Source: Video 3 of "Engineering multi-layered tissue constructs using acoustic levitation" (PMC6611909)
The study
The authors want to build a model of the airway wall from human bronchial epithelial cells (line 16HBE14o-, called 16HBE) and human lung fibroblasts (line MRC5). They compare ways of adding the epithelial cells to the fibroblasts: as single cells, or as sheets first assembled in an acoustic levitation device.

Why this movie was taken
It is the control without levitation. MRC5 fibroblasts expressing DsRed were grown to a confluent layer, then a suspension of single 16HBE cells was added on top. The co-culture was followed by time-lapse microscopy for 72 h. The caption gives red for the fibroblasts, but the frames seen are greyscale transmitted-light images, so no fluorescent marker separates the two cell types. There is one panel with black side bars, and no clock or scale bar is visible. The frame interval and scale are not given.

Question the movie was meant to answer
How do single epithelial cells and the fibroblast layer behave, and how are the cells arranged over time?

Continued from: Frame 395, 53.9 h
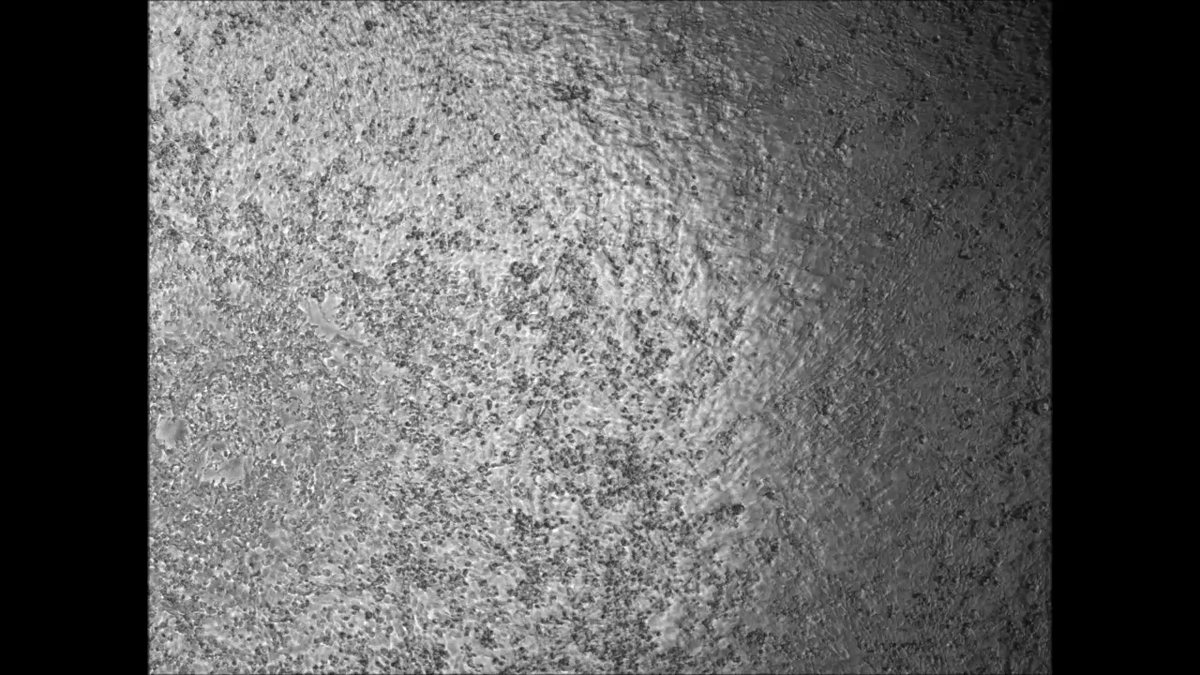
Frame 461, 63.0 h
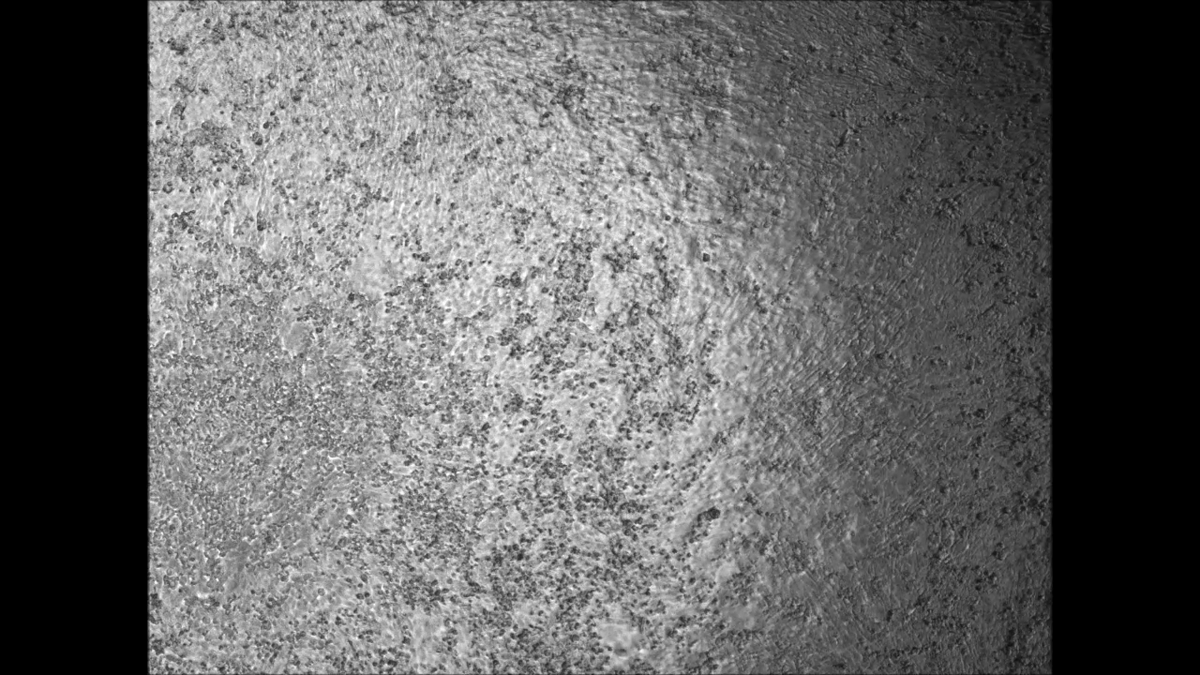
The cells now move as wide, coherent streams within a nearly covered surface. By 60–63 h neighbours share a direction over more than ten cell diameters, and one long, curving stream sweeps through the lower part of the layer and around the centre. Motion correlated over ten or more cell sizes is known in epithelial monolayers (PMC7075903), so the cells are probably coupled through junctions or a shared, moving substrate. The openings that remained or formed at the old swirl mostly fill by about 60–61.5 h, which extends the trend toward closure, while small pale areas elsewhere at 63.0 h show that pulling and refilling continue.

In the centre, dark cells thin out over a pale, finely streaked area from about 55.4 h and gather into irregular clusters around it. Cadherin adhesion could hold such clusters together, but transport on the moving layer explains the gathering at least as simply. Beside the shaded boundary, the dark band at the old clump becomes compact and sharply outlined by 60–63 h while staying in place, so it is a long-lived aggregate or fold, perhaps compacted by contracting cells; dying cells remain possible. Many round cells remain, and clustering has not produced a continuous, ordered epithelium.

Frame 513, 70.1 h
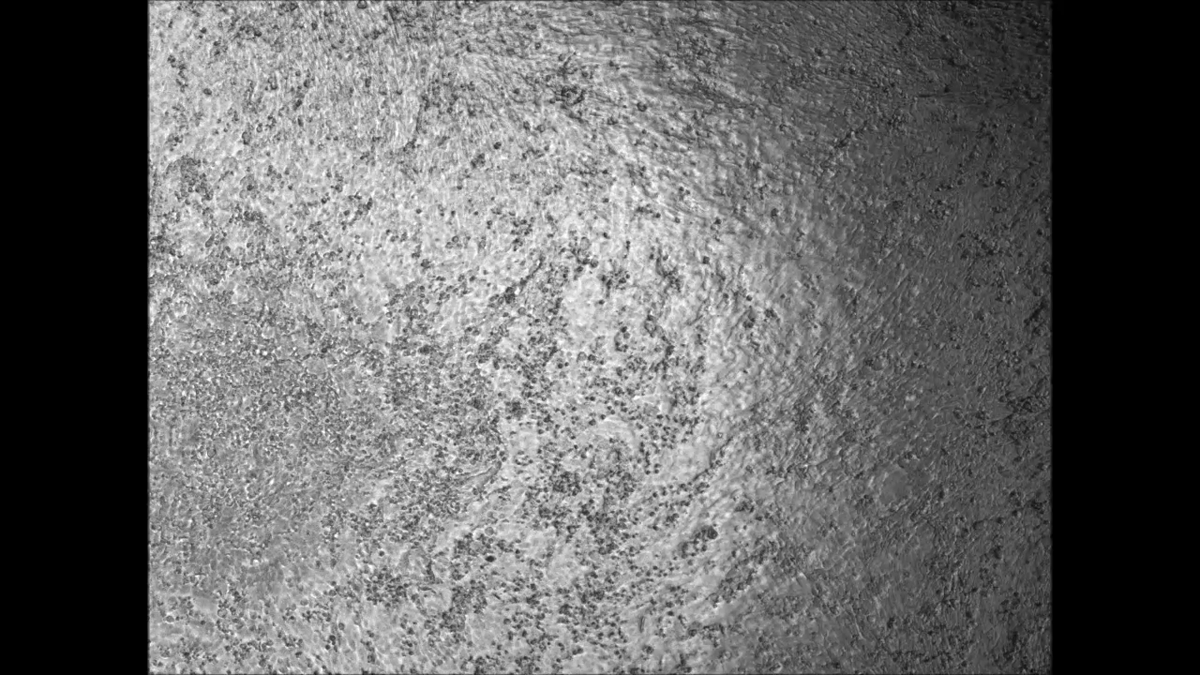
The co-culture is separating into areas that move differently. The fine-textured region around the old swirl streams at about 0.6 cell diameters per hour, faster than the centre, and cells far from it barely move. Its edge against the central area becomes easier to see from about 65 h as a pale strip clears of dark cells, and by 67.8–70.1 h it bulges toward the centre, with curved streaks wrapping part of it. Shear between a fast stream and its slower neighbours could align cells along this edge; cohesion or spreading could contribute. The region's small, pale texture is not itself evidence of sorting: it has looked low in contrast since seeding, and its texture has stayed as fine while the centre's has coarsened.

In the centre, a pale patch becomes rounder and an arc-shaped one forms below it, with dark cells clustered between them. Although some small openings seen at 63.0 h fill, flat, smooth area over the whole layer rises again, so the trend toward closure has reversed. The dark group beside the shaded boundary stays in place but becomes smaller and less sharply outlined by 70.1 h. Near the end of the 72 h, the cells form a moving patchwork rather than a continuous, visibly ordered epithelium.

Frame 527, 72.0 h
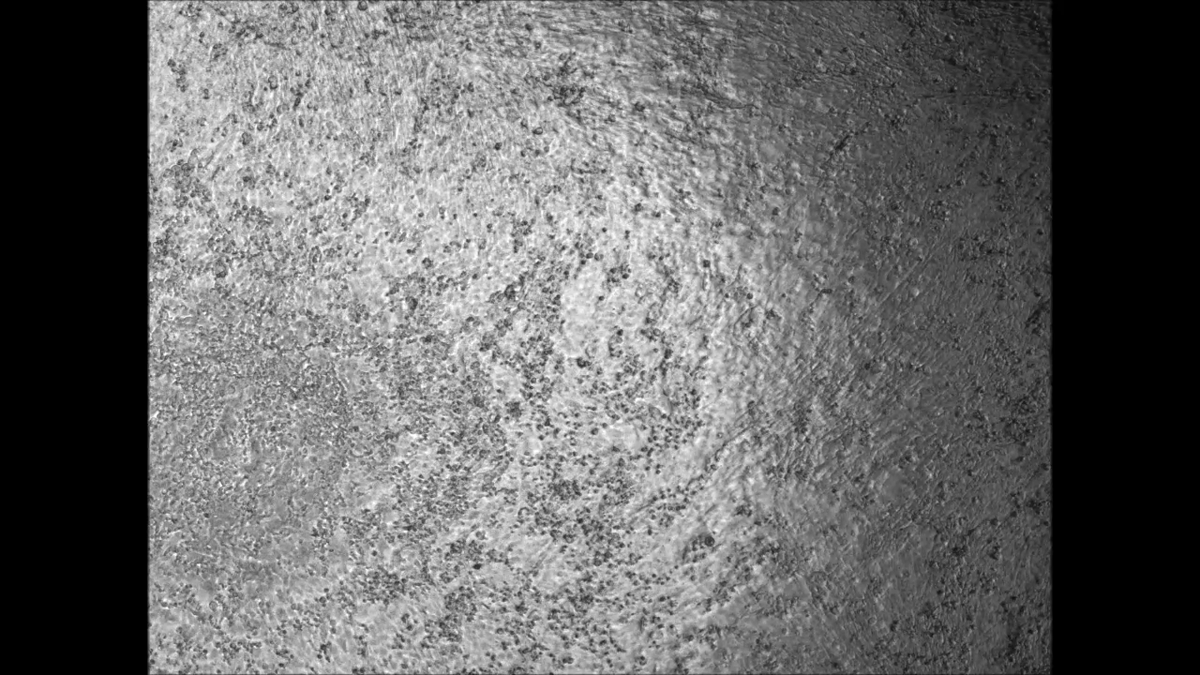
The co-culture ends the 72 h still in motion, with its patchwork of domains largely unchanged. The fine-textured region keeps its bulge toward the centre and its cells keep streaming, moving about one cell diameter in these two hours, but the curved streaks wrapping its edge fade after about 71 h. The cells that made them have probably turned or moved on, so they marked a passing state, not a stable border. The arc-shaped pale area below the centre shortens into a compact, bright-edged patch, as expected if neighbours spread into it. The rounder patch above persists, with clusters of dark cells still beside it.

Many cells remain round, and relief persists beside the shaded boundary, where lighting exaggerates it. The compact dark clump present at seeding is still in place, unspread. Single-cell seeding has therefore given broad coverage, local clustering and collective flow, without a visibly continuous, ordered epithelium. Because whole groups move together, the cells are evidently coupled, through junctions or through a shared substrate, so a simple lack of cohesion is not a sufficient explanation; persistent flow may itself keep the layer from settling. Without a marker or depth information, layering and cell-type sorting cannot be judged.

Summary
Single 16HBE cells landing on a living fibroblast layer must bind its matrix through integrins, spread, and join through cadherins, while MRC5 cells below can move and pull. At 0 h the presumed epithelial cells are round and unevenly scattered over aligned fibroblasts. By about 12 h roughly half of the dark, round cells have given way to pale, flatter profiles, consistent with adhesion and spreading. Part of this fall comes at a break in the recording (5.2–5.9 h), so handling, cell loss or optics may contribute. The dark population then stays roughly constant. A bare patch opens and rounds by 4.1 h, shrinks, partly reopens near 22 h, and is largely covered by 26.6 h.

From about 18–20 h, neighbouring cells start to move together. Flow spreads from the centre and one side until, after about 50 h, it covers over a third of the field, reaching about 0.6 cell diameters per hour and staying coherent over more than ten cell diameters. Openings form and refill as flow builds, peak at about 38–46 h, decline by 58–63 h and increase again by 70 h. At 72 h the culture is a moving patchwork, with many cells still round.

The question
The movie answers partly. Single cells attach and spread within hours, giving broad but uneven coverage by about 17.5–26.6 h. They then flow and rearrange into local clusters, pale areas and textured patches (53.9 and 72.0 h) instead of a visibly continuous, ordered epithelium; the authors' caption calls the outcome "undefined mixed cell layers". The fibroblasts start aligned; later streaks suggest local tension, without wholesale retraction. Much of the relief follows the uneven lighting. Greyscale frames, with no marker or depth, cannot show which cell type forms each domain, whether epithelium lies above fibroblasts, or whether junctions form. In the companion movie of a pre-assembled sheet, epithelial cells keep a smooth, continuous edge and slow to about a third of their early speed, whereas here cells speed up. Bare fibroblast areas there move little, so the flow here is probably epithelial or driven by epithelium.

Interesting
First, a nearly still layer becomes collectively mobile after confluence, and openings appear as it does, one lasting about thirty hours before closing through a split and a slit. In other epithelia, flow can stretch a monolayer until holes form (PMC13469578), and bronchial cells can unjam into migrating packs (PMC7542457). I am confident of the flow, less that it causes the openings. Test with labelled nuclei in both layers, mild myosin inhibition and traction-force microscopy.

Second, a fine-textured region seems to gain a distinct margin late (65–72 h). It was not the most heavily seeded area, and it has looked low in contrast since 0 h, so part of its appearance is optical. Its faster flow is clear; packing or sorting by cell type is not. Test with a moved light path, two-colour nuclear labels and E-cadherin staining or blocking.

Third, many cells remain round to 72 h, often clustered, and one clump stays in place from seeding. Another clump sat at the apex of a fan of streaks (38–46 h), perhaps as a mechanical anchor. Round cells also persist within the pre-assembled sheet, so they are not peculiar to single-cell seeding. They may be stacked, dying or, in a few cases, dividing. Test with viability and caspase dyes, phospho-histone H3, and lower seeding density.

